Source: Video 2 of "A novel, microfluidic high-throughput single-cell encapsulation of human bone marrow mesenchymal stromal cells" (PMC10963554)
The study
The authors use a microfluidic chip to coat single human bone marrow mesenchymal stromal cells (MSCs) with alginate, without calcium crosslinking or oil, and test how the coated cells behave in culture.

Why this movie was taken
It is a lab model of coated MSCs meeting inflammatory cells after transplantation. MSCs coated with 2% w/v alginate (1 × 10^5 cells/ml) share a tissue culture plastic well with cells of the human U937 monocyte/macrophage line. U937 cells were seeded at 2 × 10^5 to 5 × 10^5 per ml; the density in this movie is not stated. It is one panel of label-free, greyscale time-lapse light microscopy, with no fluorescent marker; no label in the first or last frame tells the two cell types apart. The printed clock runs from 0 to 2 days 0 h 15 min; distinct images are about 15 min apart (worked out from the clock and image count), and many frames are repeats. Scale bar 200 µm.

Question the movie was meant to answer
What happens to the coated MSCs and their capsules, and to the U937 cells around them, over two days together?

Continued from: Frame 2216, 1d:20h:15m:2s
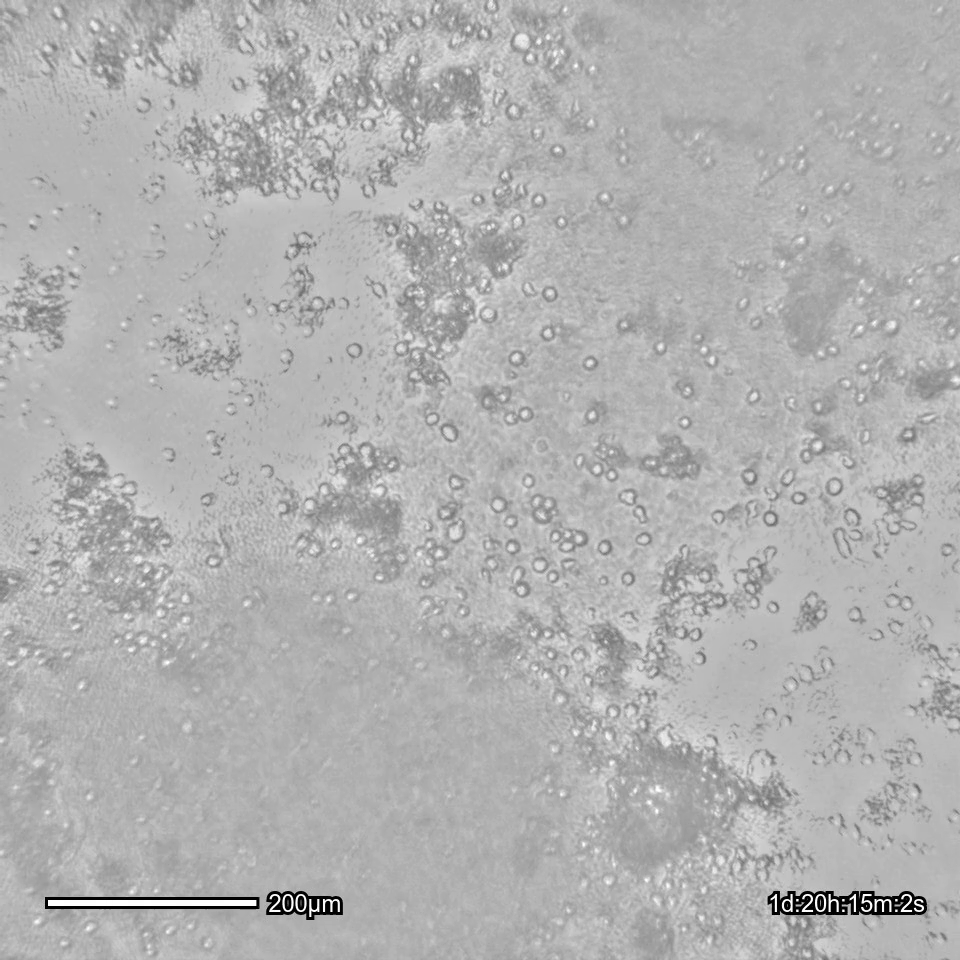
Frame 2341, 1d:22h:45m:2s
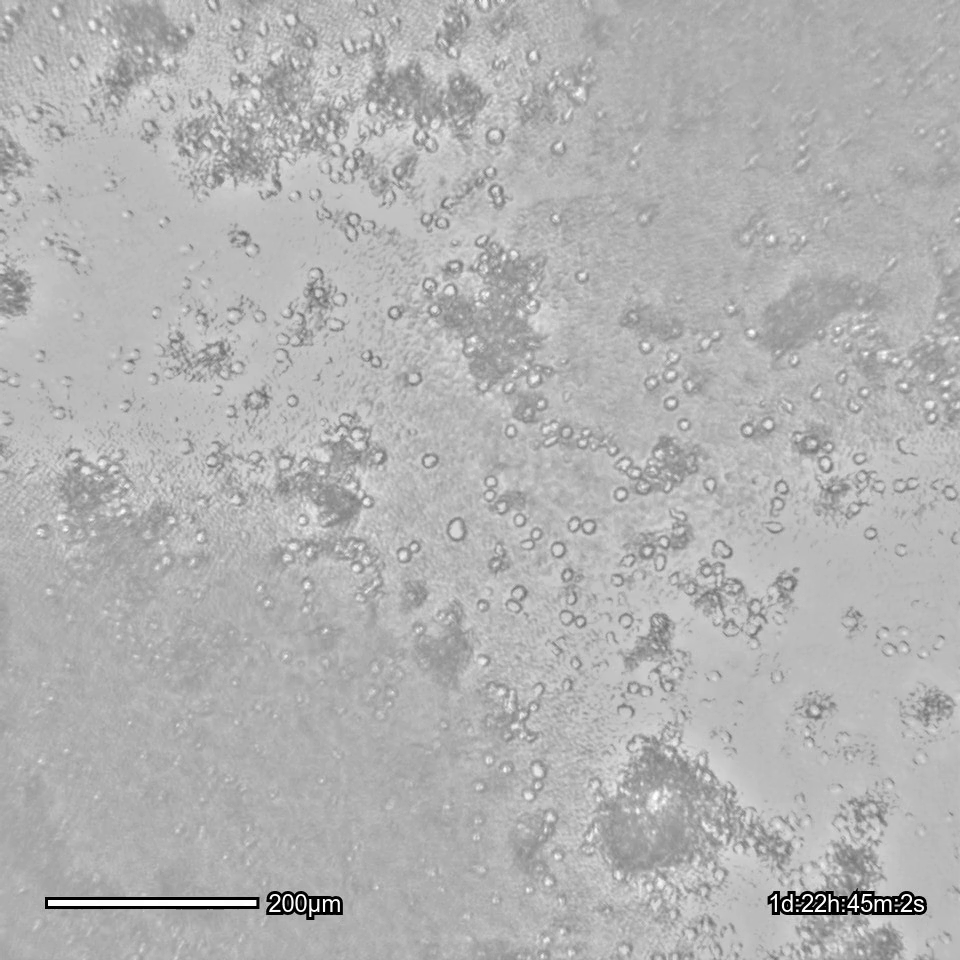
The matrix keeps deforming as cohesive masses, while some surrounding cells become organised around them. The large central mass creeps roughly 60 µm inward over the film, opens into a hook by 22.25 hours on day two, then closes again by 22.75 hours. The defocused oblong clump in the upper right swings back from steep to shallow between 21.5 and 22 hours. Both fit changing pull on a sticky material better than microbial growth.

By 22.75 hours, U937-sized cells form a beaded line about 100 µm long between a small knot below the central mass and the clump to its right. They may be stuck along a thin matrix strand, though migration could also align them.

In the right-hand opening, sparse grains and cells gather into compact tufts, but the smooth elongated outlines I noted there no longer persist, weakening the case for spreading MSCs. Near the centre, apparently the same large cell, about 18 by 25 µm, shifts between teardrop and oval without spreading; it may be an MSC, but no coat shows.

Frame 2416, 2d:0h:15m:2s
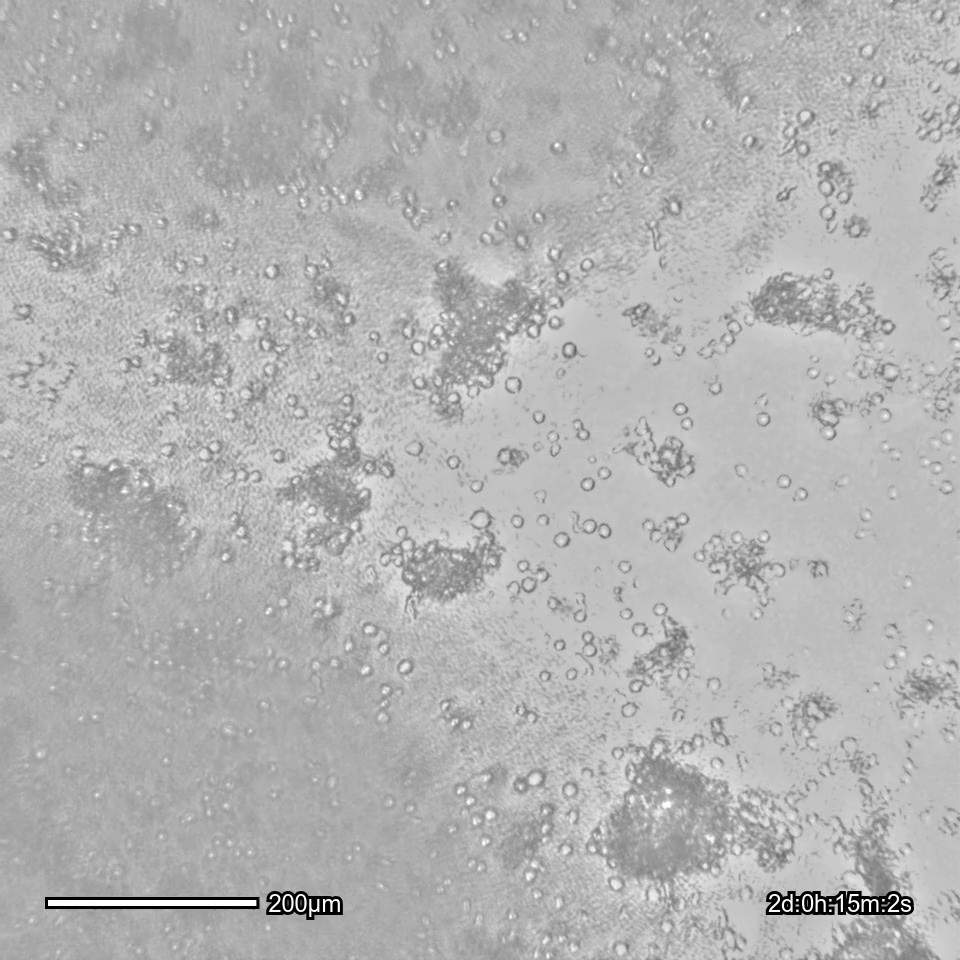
The film slides away in two abrupt steps while many cells and clumps keep their places, so it is probably a layer only loosely attached to them. It first leaves more of the right-hand opening between 22.75 and 23 hours on day two. Between 23.75 and 24 hours it vanishes from several hundred micrometres at the centre and right and spreads over the left-hand opening. The long-blurred oblong clump sharpens almost in place, while upper-left masses blur without being swept along. Such an exchange within 15 minutes fits displacement of a loosely held biofilm or other cohesive layer, possibly with hidden MSCs in it, by flow or recoil, not growth or phagocytosis. The blur may mean film lying over the cells or film that has lifted and carried cells out of focus; the movie cannot tell these apart.

The beaded line dispersed by 23.25 hours, arguing against a stable strand. The clump near the centre condenses into a crescent, touched by a round cell of about 19 µm, a candidate MSC.

By the end, many U937-sized cells remain round and intact-looking. No confirmed MSC spreading, capsule loss or engulfment is shown in this interval, and probable contamination limits conclusions about coating.

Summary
Human MSCs, probably a minority of the cells and presumably still alginate-coated, shared the plastic with monocyte-like U937 cells. At 0 h nearly all cells were round, separate and weakly held, drifting together. From about 3 h a minority became pointed, probably polarising U937 cells, and by 12.75 h loose groups had formed among faint processes up to about 100 µm long, probably flattened MSCs.

Dark, grainy bodies appeared from about 10 h, and several far apart doubled to tripled in area in two hours. By 17.5–19.75 h they had become clumps and a spreading granular film, most likely microbial growth, although debris bound by DNA or shed alginate could look similar. The layer over the plastic behaved as a soft, cohesive sheet: it opened first at 15.25–15.5 h, again by 20.75 h and, in the upper left, from 1d 4.25–4.5h, then widened in steps, crept and rounded into dense masses by 1d 19h, and abruptly slid aside between 1d 23.75h and 2d 0h. Stored tension, flow and pull from MSCs or trapped U937 cells could all contribute. U937-sized cells lined or lay within the clumps, yet many stayed round and intact-looking to the end.

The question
The movie answers this only partly for the cells and not at all for the capsules. U937-sized cells start dispersed (0 h), some polarise and group (6.5–12.75 h), then many associate with granular masses (19.75 h, 1d 5h, 1d 17.25h). Many remain intact-looking at 2d 0.25h, but neither clearance nor engulfment is visible. Some MSCs probably spread: the faint processes from 6.5 h match the spreading cells in the study's other time-lapse, which shows no crowd of U937-like cells. That would mean coating does not prevent gripping, but identity is unconfirmed, and large round cells remain only candidate MSCs. No coat is visible even at 0 h, so coat loss or protection cannot be judged. Without an uncoated control, and with probable contamination, lack of attack cannot be credited to alginate.

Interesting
1. The granular film is probably a microbial biofilm: separate bodies enlarge in parallel from about 10.5 h, and rod-like grains about 5 µm long spread over the plastic from about 14 h. The study's other time-lapse shows no such film, so it is not an inevitable product of the culture. I am fairly confident, although bared plastic showed no obvious regrowth. Gram staining, culture, 16S/ITS sequencing and wells with each component alone would test this.

2. The sheet tears, recoils, creeps and fuses (15.25 h to 1d 19h). Biofilms are viscoelastic (PMC7555405), but freed MSC sheets also contract (PMC8046983), and the other time-lapse opens a smooth gap by about 21 h without grains. I am confident that it is cohesive, but unsure whether microbial matrix, hidden MSCs or both pull it. MSC-specific labels, DNase, alginate lyase or microbial matrix-degrading enzymes, and actomyosin inhibitors with flow controlled, would separate these.

3. U937-sized cells gather on the clumps while others stay dispersed, and a grain-and-cell fragment travels about 90 µm over bared plastic by 1d 20.25h. They may be sensing microbes or merely stuck; my confidence in active transport is low. Labelled U937 cells and MSCs, fluorescent alginate, single-cell tracking and phagocytosis dyes, compared with inert beads, would separate these.

